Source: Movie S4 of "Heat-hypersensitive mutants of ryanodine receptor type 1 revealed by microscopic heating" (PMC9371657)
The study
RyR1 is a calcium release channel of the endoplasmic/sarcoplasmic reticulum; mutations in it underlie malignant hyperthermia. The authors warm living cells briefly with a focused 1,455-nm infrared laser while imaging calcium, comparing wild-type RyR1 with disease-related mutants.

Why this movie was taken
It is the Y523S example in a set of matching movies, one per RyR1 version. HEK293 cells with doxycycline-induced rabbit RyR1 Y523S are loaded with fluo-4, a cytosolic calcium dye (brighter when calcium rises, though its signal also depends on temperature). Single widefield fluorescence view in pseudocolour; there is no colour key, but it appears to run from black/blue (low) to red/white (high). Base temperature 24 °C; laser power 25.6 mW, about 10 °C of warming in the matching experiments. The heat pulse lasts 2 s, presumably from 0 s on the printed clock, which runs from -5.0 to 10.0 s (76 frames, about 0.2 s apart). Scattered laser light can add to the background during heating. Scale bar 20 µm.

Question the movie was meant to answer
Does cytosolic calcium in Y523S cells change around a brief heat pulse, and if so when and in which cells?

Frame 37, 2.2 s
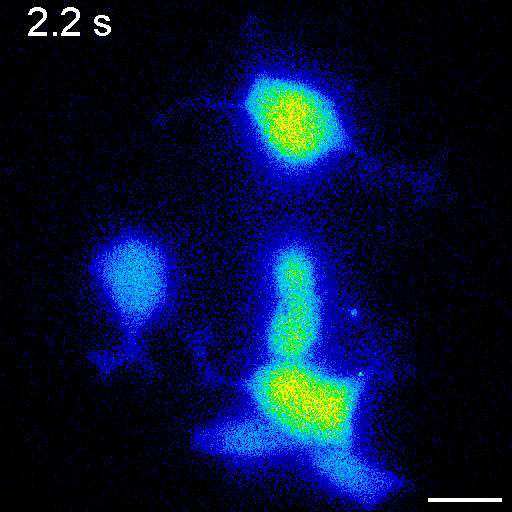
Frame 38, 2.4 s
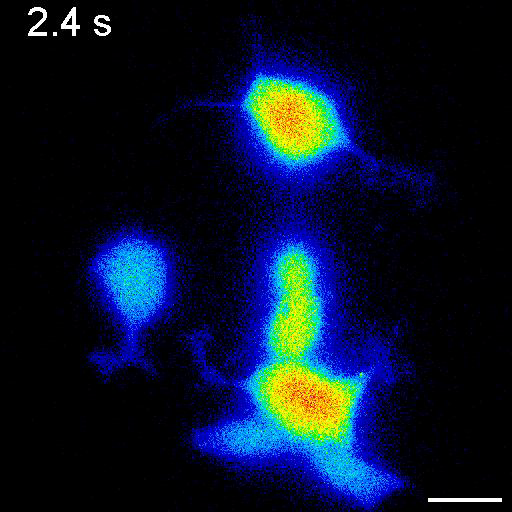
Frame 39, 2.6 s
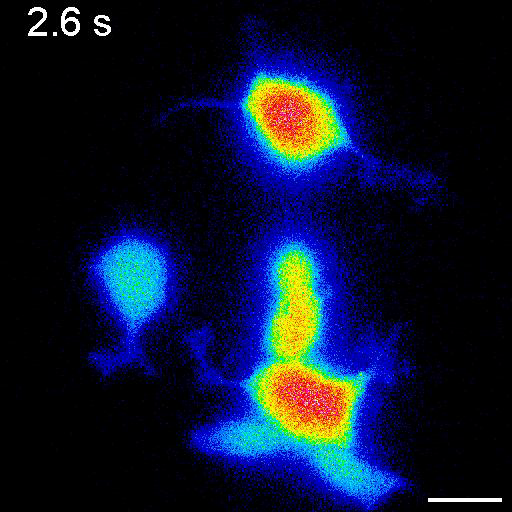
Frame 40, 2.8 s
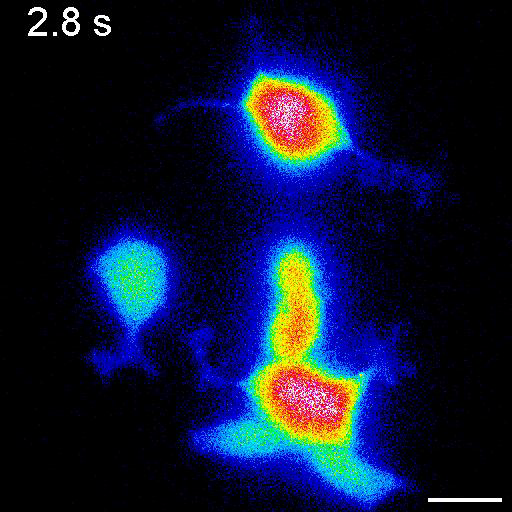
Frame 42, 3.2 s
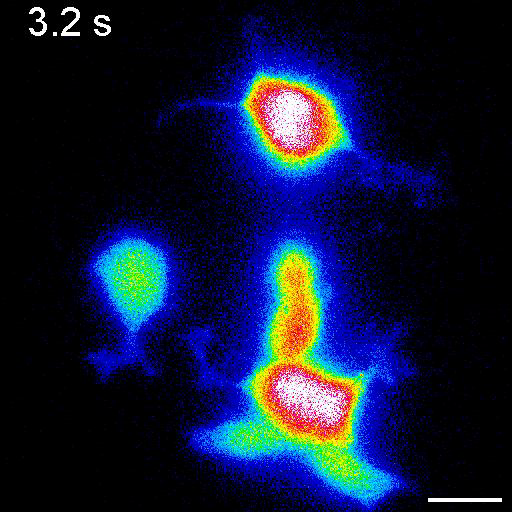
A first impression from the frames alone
Cytosolic calcium rebounds above its pre-heating level only after the laser stops. Seen: fluo-4 falls in every cell during the pulse, starts to climb within about one frame of laser-off (2.2 to 2.4 s), passes each cell's own starting level at about 2.6 to 3.5 s and stays above it. Signal above baseline seconds after cooling cannot be dye recovery. Inference: cooling, or the heat-then-cool sequence, is the effective trigger, like a rebound. Warming would lower cytosolic calcium and load the ER; both could relieve inhibition and prime Y523S channels, which then release when SERCA slows. A late result of heating that uptake masks until the pump slows is also possible.

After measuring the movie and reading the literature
Calcium overshoots after heating stops, as already published
In cells carrying the Y523S version of a calcium-release channel, the calcium signal drops during a two-second warming and then climbs above its starting level once the cells cool, which is exactly what the source paper reports and plots.

The cause of this overshoot is untested in Y523S. In what I examined I found no drug block in that mutant and no change of pulse length or cooling rate. What is seen is clear. In one movie, 7 of 7 regions lose fluo-4 signal while warmed and then exceed their own baseline after the laser stops. The scatter spot places switch-off around frame 37, a little after the printed label ends, and the main rise is present by frame 38. Regions cross baseline between 2.8 and 3.6 s and are still raised at 10 s. The result survives four different colour scales, and drift, repeated frames and scatter do not account for it. I earlier reported slight recovery before switch-off in two regions; a direct test does not support it.

The matching movies differ by channel version. Q156K overshoots in 5 of 7 regions, more slowly. Wild type is mixed, with 4 of 20 up and 4 of 20 down. R164C instead rises during heating in 23 of 23. The response is not exclusive to mutants: published wild-type traces at 24 °C show later rises with 13-17 °C pulses.

The best account is a balance of fluxes. Warming accelerates SERCA and dims the dye; on recooling, uptake slows and release from the ER through leaky or heat-opened channels, together with a cooling-evoked component, produces the overshoot. The supporting drug experiments are in R164C and wild type at 36 °C. Direct ER evidence in Y523S is weak: its ER sensor falls only slightly after heating, and heat dims the sensor during the pulse. Graded responses to pulse strength in Y523S do not separate heating from cooling as trigger, since a larger warming is followed by a larger cooling.

This is not new. The Results state that in Q156K and Y523S cells calcium fell during heating and bursts followed the onset of recooling, citing this movie. Fig. 2C plots it for Y523S with uninduced and wild-type controls, and Fig. S7 plots single Y523S cells across pulse strengths at the same base temperature. The Discussion already offers recooling-induced release, likened to rapid cooling contractures and earlier HeLa and WI-38 results. The nearest other paper I read describes cooling-evoked release in ferret heart with a far larger temperature step.

Only the idea that heat-driven ER loading primes the channels goes beyond the paper. It is not excluded, but no measurement here favours it.

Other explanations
1. Dye recovery, scatter, focus or colour-scale artefact as the cause of the overshoot: about 3%. Scatter gone by frame 38, drift at most 0.3 px, four scales agree, still raised at 10 s. Dye recovery surely contributes to the first fraction of a second (inference).
2. Cooling alone as sole trigger: about 15%. For: locked to switch-off; authors invoke it; rapid-cooling release exists in ferret heart. Against: that was 24 → 3 °C; R164C releases while hot, 23 of 23.
3. Lasting heat-induced release masked by uptake as the main part of the mixture: about 35%. For: authors' net-flux argument and graded thresholds, though cooling size scales with heating size, so grading does not separate 2 from 3. Against: no consistent rise before switch-off, 0 of 7 regions beyond 3 SD.
4. ER loaded during heating, then overflowing, as the main part: about 6%. ER sensor masked during the pulse; no clear overfilling afterwards in Y523S.
5. Spontaneous oscillation: about 1%; 7 of 7 respond together from flat baselines.
Items 3 and 4 are shares within the mixture, not exclusive alternatives to it.

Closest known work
PMC9371657 (opened): same movie, same statement, same recooling idea; nothing is left as new except the untested ER-loading step. PMC3337403 (passages read): rapid cooling releases SR calcium in ferret ventricle, and pump suppression is judged not the main mechanism; differs in cardiac tissue and cooling 24 → 3 °C. HeLa and WI-38 recooling bursts via IP3 receptors (refs 21, 11 of the source): known only through its text, not found by search. PMC9393153: listing only, not opened.

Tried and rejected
Scatter, label timing, drift and repeated frames and colour-scale choice (four scales): rejected as causes. Recovery before switch-off, which I first reported in two chain regions: not supported when tested, withdrawn. Crossing time against distance from the heat spot: judged only from seed positions, no simple order, not a formal test. A first version of the measurement crashed on a print error and was rerun. Linear ΔF/F0 not attempted: no colour key, bright cells saturate.

